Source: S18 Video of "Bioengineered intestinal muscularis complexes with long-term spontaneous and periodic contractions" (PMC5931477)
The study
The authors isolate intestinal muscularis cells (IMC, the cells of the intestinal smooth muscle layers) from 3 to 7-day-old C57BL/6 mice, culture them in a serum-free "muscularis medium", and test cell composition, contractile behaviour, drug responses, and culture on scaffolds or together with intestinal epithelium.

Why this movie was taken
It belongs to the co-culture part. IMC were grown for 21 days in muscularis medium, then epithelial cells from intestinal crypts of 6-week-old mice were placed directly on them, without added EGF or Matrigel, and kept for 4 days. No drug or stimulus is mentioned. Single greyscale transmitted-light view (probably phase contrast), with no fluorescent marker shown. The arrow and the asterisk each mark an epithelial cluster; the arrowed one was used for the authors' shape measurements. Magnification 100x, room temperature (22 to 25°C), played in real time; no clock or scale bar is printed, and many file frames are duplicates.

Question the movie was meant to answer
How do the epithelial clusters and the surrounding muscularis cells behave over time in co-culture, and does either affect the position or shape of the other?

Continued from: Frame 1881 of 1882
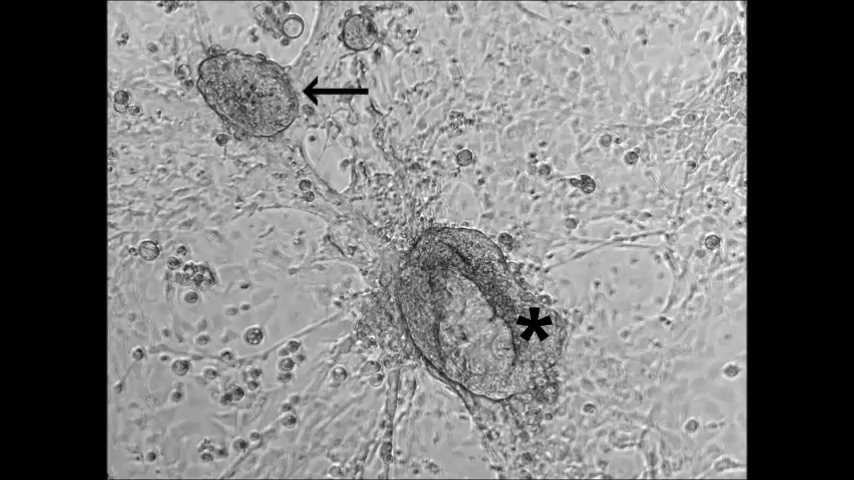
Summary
Crypt-derived epithelium persists as cohesive clusters on a contractile muscularis network, attached closely enough to be moved by it. The tract between the clusters shortens, probably through calcium-activated myosin, then lengthens more slowly as tension falls and tissue recoils. Sixteen inward pulls occur, 105 to 135 file frames apart; no clock is printed, but if the file runs at about 30 frames per second, as the study's S2 file does, that is about one every 4 seconds. After a small first pull, each draws the arrowed cluster toward the asterisked one by about a tenth of the arrowed cluster's length.

Other regions join in. Near frames 169, 397 and 893 the arrowed and small round clusters swing across the tract, pulled from beyond the small cluster. Near 657 and 1157 they are hauled the opposite way by about a quarter of the arrowed cluster's length, with tissue bunching on its outer flank. A patch beyond the asterisked cluster releases at the start and contracts near 820 and 1420. After the second haul has recovered, only plain inward pulls remain for the arrowed cluster, as deep as before. It ends with its size and border intact, near where it began.

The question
The movie answers half of this clearly. Muscularis changes epithelial position: the arrowed cluster moves with its neighbours while loose cells in cell-free areas stay fixed, which excludes dish drift. It also changes epithelial shape: the cluster typically becomes 3 to 5% longer along the tract and about as much narrower at peak pull, with area almost unchanged, and turns by a few degrees during swings. Both changes reverse, and tilting would not readily give matched lengthening and narrowing. The asterisked cluster moves too, by only about a tenth to a fifth of the paired cells' travel and in the opposite direction, its far rim slightly more than its near rim. Local attachment and force balance therefore decide how much a cluster moves.

An effect of epithelium on muscularis is not shown. Muscularis cells cultured alone in the study's S2 movie contract rhythmically and form strands meeting at nodes, so epithelium is not needed for either. Whether it shifts the position of a node or changes the rhythm remains open.

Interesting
1. Sideways swings and hauls follow about every second inward pull, 225 to 265 frames apart, just as the tract lets go, then stop. Neighbouring regions may be triggered by the tract, by its stretch, or by a shared pacemaker. I am sure of the timing, unsure of the cause. In intact gut, Cajal cells pace muscle through gap junctions (PMC7806270), and in mouse intestine tetrodotoxin abolishes the grouping of contractions but not the contractions themselves (PMC7817771). In the study's muscularis-only tetrodotoxin movie, motion continues at 10 µM and largely stops at 400 µM. Wide-field calcium imaging with gap-junction block, and low-dose tetrodotoxin on co-cultures that show swings, would separate these.

2. The paired cells on the tract travel about half as far again as the epithelium, and tissue nearer the asterisked cluster also moves more than the epithelium. Shortening therefore seems concentrated close to the asterisked cluster, while the stretch beside the arrowed cluster lengthens passively. I am confident of the difference, less of which cells generate the force. Traction-force microscopy, plus laser cutting of single strands, would test this.

3. The patch beyond the asterisked cluster acts only about once per 600 frames, out of step with the tract. Rhythm is therefore not uniform even within one field. A cell-free gap separates part of the two regions, so coupling may be weak there. Only two full contractions are seen, so the interval is tentative; longer recordings would show whether it is regular.

